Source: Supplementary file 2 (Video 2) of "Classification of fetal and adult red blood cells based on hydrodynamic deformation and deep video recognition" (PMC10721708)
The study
The authors push diluted human blood, from adult donors or from the umbilical cord (fetal cells), through an injection-moulded microfluidic chip, film single red blood cells, and test whether a neural network for video can tell the two cell types apart.

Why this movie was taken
It is one of two example clips, one adult and one fetal, in the format prepared for the network. From the order in the paper this is probably the fetal cell, but the file is not labelled. Imaging is bright field, unstained, greyscale, with a 100x oil objective; recording was at 500 frames per second (2 ms per frame if none were skipped). The channel is 10 µm deep and narrows from 50 µm to 5 µm at the constriction. The clip is a small crop that follows one tracked cell, so the cell's travel along the channel is largely removed; black areas around the image are zero-padding. No scale bar or clock is given.

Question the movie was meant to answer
How do the outline and appearance of a single red blood cell behave over time as it is carried through the constricted channel?

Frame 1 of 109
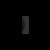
The system is a single human red blood cell carried by flow, a flexible bag of concentrated haemoglobin with no nucleus and no motor to drive its shape changes. Its lipid bilayer is anchored to a spectrin-actin network through band 3-ankyrin and protein 4.1 complexes. The bilayer resists stretching in area, while the spectrin network yields to shear and recoils. In a typical adult discocyte about 8 µm wide, membrane area well exceeds what the volume needs, so the cell can fold or elongate without stretching its surface. Fetal cells are on average larger and carry mostly haemoglobin F; this is probably one, though the file does not say.

The experiment tests how this cell responds to shear and to a 5 µm gap narrower than its resting diameter. Because the channel is 10 µm deep, the cell could pass by turning edge-on as well as by deforming. At 2 ms per frame, 109 frames would span about 0.22 s, so responses should be mainly passive mechanics.

At this moment the cell probably is only partly in view: a faint dark band, plausibly its leading edge refracting and absorbing light, lies against one side of a narrow strip of image. No complete outline or central dimple is resolved, so its resting shape, orientation and any deformation cannot yet be judged.

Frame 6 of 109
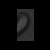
The red blood cell is being carried into view front first, which supports the earlier reading of the dark band as its leading edge. Over about 10 ms more of the same cell is exposed, so its growing outline reports transport, not swelling; the rear is still cut off.

The front is a smooth, rounded cap but lopsided, with one flank curving tightly and the other sloping back in a long oblique line. The cell is therefore probably tilted, or sheared off-axis by faster flow on one side, with the spectrin network yielding while the membrane keeps its area. No channel wall is visible, so squeezing by the constriction cannot be claimed.

Inside the dark, refracting rim lies a brighter zone, and by the last two frames a darker patch borders it, leaving an oblique bright band. This suggests uneven haemoglobin thickness, perhaps a tilted dimple or a fold, though focus can reverse which regions look bright.

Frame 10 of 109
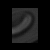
The red blood cell is still being carried in front first, and over these 8 ms its front keeps nearly the same lopsided curve, so this is mostly transport with no clear new deformation. Its long flank now bends round towards the trailing side, suggesting that the widest part is coming into view, though the rear remains hidden.

The inner dark patch has opened into a broad area, and the bright band is now a crescent of fairly even width that follows the outer rim. This favours a thick haemoglobin-rich rim around a thinner dimple over a simple fold. The crescent fades along the opposite flank, so the disc is probably tilted, or flow has pushed its contents to one side; focus could also contribute.

A dark edge emerges ahead of the cell, beyond its long flank. It is possibly the narrowing channel wall, or another cell, but clear fluid still separates them, so no contact or squeezing is shown.

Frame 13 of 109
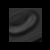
The red blood cell is still gliding in front first, and enough of its body is now in view to show an elongated form lying oblique to its travel. Over about 6 ms the flank facing the dark edge has begun to curve back at the trailing side, while a faint, thin contour now marks the opposite flank. The dark interior is therefore becoming an oval enclosed by the cell, which supports a thinner centre over a fold. The broad crescent on one side against a faint contour on the other favours a tilted disc, though shear-displaced contents or focus could look similar.

The long flank lies slightly flatter than before, perhaps from a small rotation or from stretching as the fluid accelerates; the hidden rear prevents a choice.

The dark edge ahead stays straight and oblique, so it is more probably the converging channel wall than another cell. Fluid still separates it from the membrane, so any force on this flank is probably hydrodynamic, without contact.

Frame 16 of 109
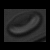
The red blood cell has now come fully into view, with fluid behind its rounded trailing end. It is a closed, smooth oval, a little under twice as long as wide, riding oblique to its travel. Its long axis lies roughly parallel to the probable channel wall, so the converging flow is probably orienting it along the streamlines. Fluid still separates it from that edge, so the oval is not shown to come from squeezing.

The bright crescent now tapers at both ends and stays on the wall-facing flank, while the opposite outline remains thin. This strengthens the case for a disc or shallow cup tilted about its long axis, with a thick haemoglobin-rich side. A tilted disc also looks narrower, so true stretching of the spectrin network remains unproven.

Over these 6 ms the exposed contour barely changes. Recovering red cells typically relax over about 100 ms, so a stretch set upstream could persist here.

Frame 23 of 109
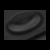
The red blood cell is being carried deeper into the taper, where converging flow is turning it towards the direction of travel. Over about 14 ms its long axis swings by roughly 5 degrees, while the longest dimension stays the same to within about 2% and the oval narrows by only a few percent. The straight wall edge draws closer. Two dark specks that appear against the wall fall behind by roughly a tenth of a cell length per frame; whether on the chip or the camera, they are fixed references, so they report the cell's advance.

Fluid accelerating into a narrowing passage pulls a cell along the flow and compresses it sideways, which the spectrin network can accommodate by shear at nearly constant membrane area. Here the steady length shows that turning accounts for most of the flatter outline. Slight sideways compression, or a small roll of a tilted disc, could explain the remaining narrowing.

The thick, bright crescent stays on the wall-facing flank, so the cell is not tumbling; membrane circulation cannot be judged without a surface marker. A strip of fluid persists along the wall, so the load is still probably hydrodynamic.

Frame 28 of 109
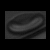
The red blood cell is closing on the converging wall, and its wall-facing flank is responding. Over about 10 ms the fluid layer narrows steadily from a broad strip to a thin one, and the leading half of that flank straightens until it runs nearly parallel to the wall. While the specks remain visible, they show the cell veering inward along a shallower path than the wall's slope, so the wall gains on it.

In other flows, deformable cells near walls experience a lift force directed away from them; here any lift is too weak to hold the gap. Pressure and shear in the thinning film probably load this flank and let the spectrin network shear, though rotation could also contribute. The crescent now looks more bent, its front part following the wall, which suggests slight bending of the thick rim.

The opposite contour is little changed, so there is no whole-cell collapse. A bright strip still separates cell and wall, but diffraction prevents a reliable film thickness, so contact is not shown.

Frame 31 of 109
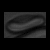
The red blood cell has reached the mouth of the constriction, and its front is probably beginning to be squeezed. Over about 6 ms the bright fluid strip dims and then vanishes along the leading half of the wall-facing flank, where the dark borders of cell and wall merge, while fluid still separates them at the rear. The film has therefore thinned first at the front. Contact is possible, but overlapping diffraction edges could hide a lubricating layer.

Just ahead of the cell the wall bends from its slope towards the direction of travel, probably marking the entrance to the narrow passage. The cell's front turns with it: the whole outline becomes flatter and slightly longer, and the front part of the opposite flank loses some of its curve. The thick rim now follows a gentle S, so different parts of the cell have turned by different amounts. Rigid rotation alone would not produce that, which favours local bending and shear of the spectrin-supported membrane, with haemoglobin solution redistributing inside.

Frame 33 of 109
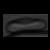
The red blood cell is swinging into the passage and bending around the corner at its mouth. Within 4 ms its long axis turns from clearly oblique to almost parallel with the wall of the passage, much faster than its earlier drift. The front lies along the straight section while the rear still overhangs the slope, so the wall-facing flank curves around the corner. The cell also becomes modestly narrower and slightly longer, consistent with membrane shear at nearly constant area.

A small fluid wedge is now visible beneath the rounded front. Behind it, the dark borders of cell and wall remain merged, so contact or a thin lubricating film is still possible.

The dark inner patch shrinks to a short lens midway along the opposite flank, and the bright zone thickens at both ends around a narrower waist. The disc is probably rolling more edge-on, folding its dimple, or both. The opposite wall is not visible, so squeezing from two sides is not shown.

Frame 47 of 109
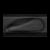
The red blood cell is now inside the narrow passage and is settling into an asymmetric, slipper-like shape: a blunt front, and a rear drawn into a tapered tail towards the near wall. The tail forms first, as the rear clears the corner. The far wall then comes into view, so the cell is confined on both sides, with a bright line, consistent with a lubricating film, persisting along the far wall.

Between frames 40 and 43, about 6 ms, the cell lifts off the near wall from front to back: a bright fluid line opens beneath the front, then beneath the middle, and finally the tail swings roughly a third of the gap clear of the wall. The tail then sinks back and the film beneath the body is no longer resolved. The cell was therefore not stuck there. The force is not visible; fluid pressure in the thin film, or a rock of the whole cell after it cleared the corner, are guesses.

Overall length hardly changes. The dumbbell-like interior loses its waist during the same lift and becomes a forward-widening wedge. That coincidence favours a roll or turn of the disc, though bending with haemoglobin solution pushed forward could contribute. Membrane circulation cannot be tested here; simulated slippers in narrow rectangular channels held their shape without it (PMC6470855).

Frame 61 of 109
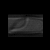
The red blood cell is filling the passage more fully and changing from a slender slipper into a broad front lobe with a hollowed rear. From about frame 52 the bright line along the far wall fades beside the lobe, and by frame 61 it is interrupted, so the film there has probably thinned. Dark fringes overlapping both walls are probably diffraction, so contact remains unproven. The cell also shortens slightly by frame 59, as expected if widening is paid for by length at nearly constant area; at frame 61 the crop cuts off its front.

The lobe's rear boundary changes gradually over about 28 ms from an oblique line to a steep curve reaching the far wall, and its far end shifts rearward relative to the tail. The dark rear patch pales into a lens with dark edges. The dimple is therefore probably deepening or folding into a rear-facing pocket, as haemoglobin solution redistributes; rolling could look similar. The rearward shift would also suit membrane circulation, but without a surface marker it does not show it.

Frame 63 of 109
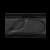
The red blood cell is keeping its rear-hollowed slipper shape as it moves along the passage, with only slow internal change over these 4 ms. The wider crop brings its front back into view: a smooth, rounded and nearly symmetrical cap, with fluid in the corners between it and both walls. The front is therefore not pinned to either wall. The far-wall film line is bright there and again beside the rear, and stays interrupted only beside the middle, where the cell is probably closest to the wall.

The lobe's rear boundary steepens slightly again, its far end moving a little closer to the tail, so the folding, rolling or membrane circulation suggested earlier may be continuing. The cell is a little over twice as long as the gap is wide, with no sudden recoil or lengthening. The spectrin network is probably holding its sheared state near a balance between wall confinement and flow, while pressure from behind drives the cell forward.

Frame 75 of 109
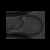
The red blood cell is leaving the constriction, and its front lobe is spreading as soon as the walls let go. For about 16 ms, to frame 71, the rear-hollowed slipper changes little, which supports the earlier idea of a near-steady shape under confinement. At frame 73 the walls begin to flare just ahead of the front. By frame 75 the lobe has ballooned on both sides to roughly 1.4 times the gap width, while the rear remains inside and the cell's flanks bend around the exit corners.

This takes about 4 ms, much faster than the 100 to 300 ms reported for free relaxation (PMC7303906). Fluid slowing in the widening channel therefore probably compresses the front lengthwise and spreads it sideways, as described for red cells leaving other constrictions (PMC7303906), with spectrin recoil helping. Haemoglobin solution probably shifts into the lobe too.

The bright internal band keeps nearly the same brightness and curve from the far shoulder to the tail side, and the rear hollow persists behind it with a fainter rear outline. The spreading is therefore confined to the front, and the fold or dimple shows no sign of opening. The crop reaches the tail, so total length is uncertain.

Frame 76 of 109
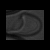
The red blood cell's front lobe keeps spreading sideways as it clears the exit. In a single 2 ms step the lobe widens by roughly a fifth and shortens slightly from front to rear boundary, becoming wider than long. This supports lengthwise compression in decelerating fluid, with membrane shearing at nearly constant area and haemoglobin solution shifting outward; spectrin recoil may assist.

On the far side, the dark borders of cell and wall, merged one frame earlier, are now separated by a continuous bright strip around the lobe's shoulder. Fluid has therefore reopened this gap, which argues against lasting adhesion. Near the other exit corner, the trailing flank still overlaps the wall's border.

The lobe's dark outline now hooks inward at the far shoulder. From there the bright band and curved inner boundary run on unchanged, and a faint contour still crosses behind them towards the tail. The hollow is therefore probably enclosed by a thin rear part of the cell, such as the rim of a cup or a dimple seen obliquely, more than an open pocket.

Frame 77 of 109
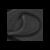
The red blood cell's lobe has nearly stopped widening: after growing by about a fifth in the previous step, it gains only a few percent in these 2 ms. Compression by decelerating fluid is therefore probably easing as the front reaches the broader channel, while spectrin shear and internal viscosity resist further spreading, although one slow step is limited evidence.

The release moves rearward. Fluid now widely separates the far shoulder from its wall, and a bright strip has appeared between the near flank and its wall, leaving their dark borders merged only farther back. The near-side flank is thus freeing from front to back, again without sign of lasting adhesion.

The rear boundary of the lobe loses its sharper bend and becomes a smoother arc as the near arm swings outward with the flare. The far shoulder's hook lengthens into an oblique lip pointing rearward, and a very faint contour continues from it towards the tail. The hollow thus still looks enclosed behind a curved floor, so the fold or dimple has not flattened out. Rolling or focus could also contribute to the lip's change.

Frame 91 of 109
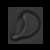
The red blood cell is now free of both walls and is slowly turning across the flow while keeping the folded shape the constriction gave it. By frame 79 the near flank and tail are clear of the exit corner, and the tail ends in an intact, rounded tip, with no sign of adhesion. Over the next 24 ms the cell becomes about a tenth shorter along the flow and as wide as it is long. This is mostly a turn: the line from tail to far shoulder swings by about 9 degrees, its length stays the same, and so does the depth of the lobe in front of it. The cell's longest dimension falls by only about 4%.

The ballooning has thus given way to near-rigid rotation, probably driven by flow that differs between the two sides of an asymmetric body. Spectrin recoil, damped by membrane and haemoglobin viscosity, accounts for little of the outline change.

A clearer thin contour now runs from the far shoulder to the tail tip, enclosing a pale lens, as expected for the rim of a cup or dimple seen obliquely. The lens broadens slightly as its inner boundary straightens, suggesting a little slow unfolding, though rolling could contribute. The persistent tail shows that recovery is incomplete.

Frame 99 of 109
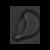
The red blood cell is still turning in open fluid, more slowly than before, and its outline is otherwise nearly steady. Over these 16 ms the line joining tail and far shoulder swings about 4 degrees further across the flow. Its length and the depth of the lobe in front of it stay the same, so the tail is not being drawn in. The cell becomes a few percent shorter along the flow and slightly wider than long because of this turn. By frame 99 the front meets the edge of the field, so the apparent length there is partly cropping.

A turn also explains why the cell can pass the point of equal length and width, which a disc simply regaining its round outline would not do. Residual shear across the channel probably drives it. Any spectrin recoil is too slow or too small to show in the outline over this interval, or weak flow is balancing it.

The pale lens keeps its width and its curved inner boundary, so the dimple or fold has not opened out. The blunt tail also remains, showing that recovery is still incomplete.

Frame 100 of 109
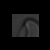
The red blood cell shows no measurable shape change over this 2 ms step, at least in the part still in view. The far shoulder keeps its curve, and the pale lens stays enclosed between the thin rear contour and the curved inner boundary with nearly the same spacing. The dimple or fold has therefore neither snapped open nor visibly rolled. The tail, near flank and foremost edge fall outside the tighter crop, so their absence is not retraction, and the cell's length and width cannot be measured here.

This stillness fits the slow late phase, in which the cell turned by only about half a degree per frame over the previous 16 ms and its body kept its size. By contrast, the lobe widened by about a fifth in a single step at the exit. With the walls gone, only weak residual flow and slow spectrin recoil against membrane and haemoglobin viscosity are left to act, and one step is too short to show either.

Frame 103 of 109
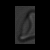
The red blood cell keeps its folded, tailed shape over these 6 ms while it probably moves out of the camera's field. Its leading side is cut off a little more in each frame, mirroring the stepwise exposure at entry. The far shoulder keeps much the same curve, so the missing front reports transport, not shortening, and whole-cell length can no longer be measured.

At frame 103 the tail and part of the near flank are back in view, confirming that their earlier absence was cropping. The tail still ends in a rounded tip, and just ahead of it the flank slopes inward, leaving the tail as a projecting corner. The pale lens spans from shoulder to tail, its inner boundary still bowed forward. The dimple or fold therefore persists roughly 50 ms after exit, which fits slow recoil of the spectrin network against membrane and haemoglobin viscosity. A tilted cup, held by weak residual flow, could look similar.

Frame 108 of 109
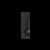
The red blood cell is being carried out of the camera's field, still folded, so the record ends before its recovery does. The front, far shoulder and inner boundary of the pale lens are lost in turn, until only the tail and part of the thin rear contour remain. The tail tip approaches the field edge in fairly even steps, so the apparent shrinkage is transport, with no abrupt change in speed.

What stays visible barely changes over these 10 ms. The lens remains enclosed while it can be followed, to about frame 105, and the tail keeps a rounded tip around a bright spot, with no thread or fragment pulled off. The membrane there shows no sign of tearing, though the rest of the cell is out of view.

Nearly 60 ms after the cell cleared the walls, incomplete recovery is expected if it relaxes over the 100 to 300 ms reported for red cells (PMC7303906), set by membrane viscosity against spectrin elasticity. The persistence of fold and tail points to the slower end of that range, or to weak flow holding a non-resting shape. A tilted cup could still mimic the lingering fold, and this single passage cannot show whether the cell is fetal.

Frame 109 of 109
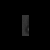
The red blood cell has almost left the camera's field, carried forward by the flow with its tail last, and shows no new shape change. Over this 2 ms step the bright spot in the tail is cut to a sliver and the thin rear contour is nearly lost, in line with the steady transport before. The remaining tail border is still smooth and rounded, and the fluid behind it holds no visible thread or fragment, so the tail shows no sign of shedding membrane. Its final recovery is not recorded.

Across the whole passage, the cell bent at the entrance, briefly lifted off one wall, held a slipper-like shape between the walls, ballooned within a few milliseconds at the exit, then slowly turned while keeping its folded, tailed form. That contrast suggests that wall confinement and changing flow drove the fast changes, while spectrin recoil against membrane and haemoglobin viscosity was too slow to restore the resting shape within the record. Tilt remains an alternative for part of the outline change.

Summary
A red blood cell has no motor. Flow and walls deform it, its spectrin network shears and recoils, its bilayer keeps nearly constant area, and membrane and haemoglobin viscosity slow recovery. Times assume 2 ms per frame. The cell entered view front first and was a complete oblique oval by about 30 ms, probably a tilted disc or shallow cup. To about 44 ms it mainly turned towards the flow; to 60 ms the converging wall drew near and the fluid film thinned. Within about 4 ms, to 64 ms, it swung and bent around the entrance corner. At 78–84 ms it lifted briefly off the near wall, from front to tail, and its interior rearranged. By 92 ms it was a blunt-fronted, tailed slipper between both walls; by 120 ms it had a broad front lobe and a hollow-looking rear, then changed little until about 140 ms. At the exit (144–152 ms) the lobe ballooned within milliseconds. Free of the walls by 156 ms, it turned slowly across the flow by about 13 degrees with its body nearly unchanged, and left view by 216 ms still folded or cupped.

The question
The movie answers this partly. The outline goes from oblique oval (frames 16–23), through corner bending (31–33) and a short lift-off (41–43), to an asymmetric slipper (47–71), a ballooned lobe (75–77), and a slowly turning, tailed cell (79–99). Inside, a bright crescent gives way to a wedge, then to a curved band bordering a pale rear lens that persists through and after the exit (to 105). Most of the sequence is clear in outline. Its three-dimensional cause is not: tilt, rolling and focus can mimic stretching or folding. Cropping hides the complete cell at both ends, and the resting shape and full recovery are missing. One unlabelled cell cannot show a fetal–adult difference.

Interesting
First, the cell spread at the exit within about 4–8 ms but then showed almost no recovery for over 40 ms. The distance from tail to far shoulder and the depth of the lobe stayed constant while the whole cell turned, so its shortening along the flow is mostly rotation. A deformation index tied to the flow axis would misread this as relaxation. Confidence is good for the turn in the image plane, and lower for its cause, probably uneven flow across an asymmetric body. The cell in the paper's other clip also turns after its exit at nearly constant length. Stopping the flow after exit would separate turning from recoil, for which 100 to 300 ms is reported (PMC7303906).

Second, the cell left the near wall within about 6 ms, front first and tail last, just as its dumbbell interior became a wedge. The slipper may thus have been set by a quick roll more than by slow folding. Confidence is moderate for the lift and low for the roll; imaging from two angles would decide.

Third, the tail formed beside the wall whose corner the cell had rounded, and it outlasted confinement. Entry position and tilt may therefore set the slipper's handedness. Confidence is low from one passage; comparing cells entering centrally and from either side would test it. A bead on the membrane would show whether it circulates.

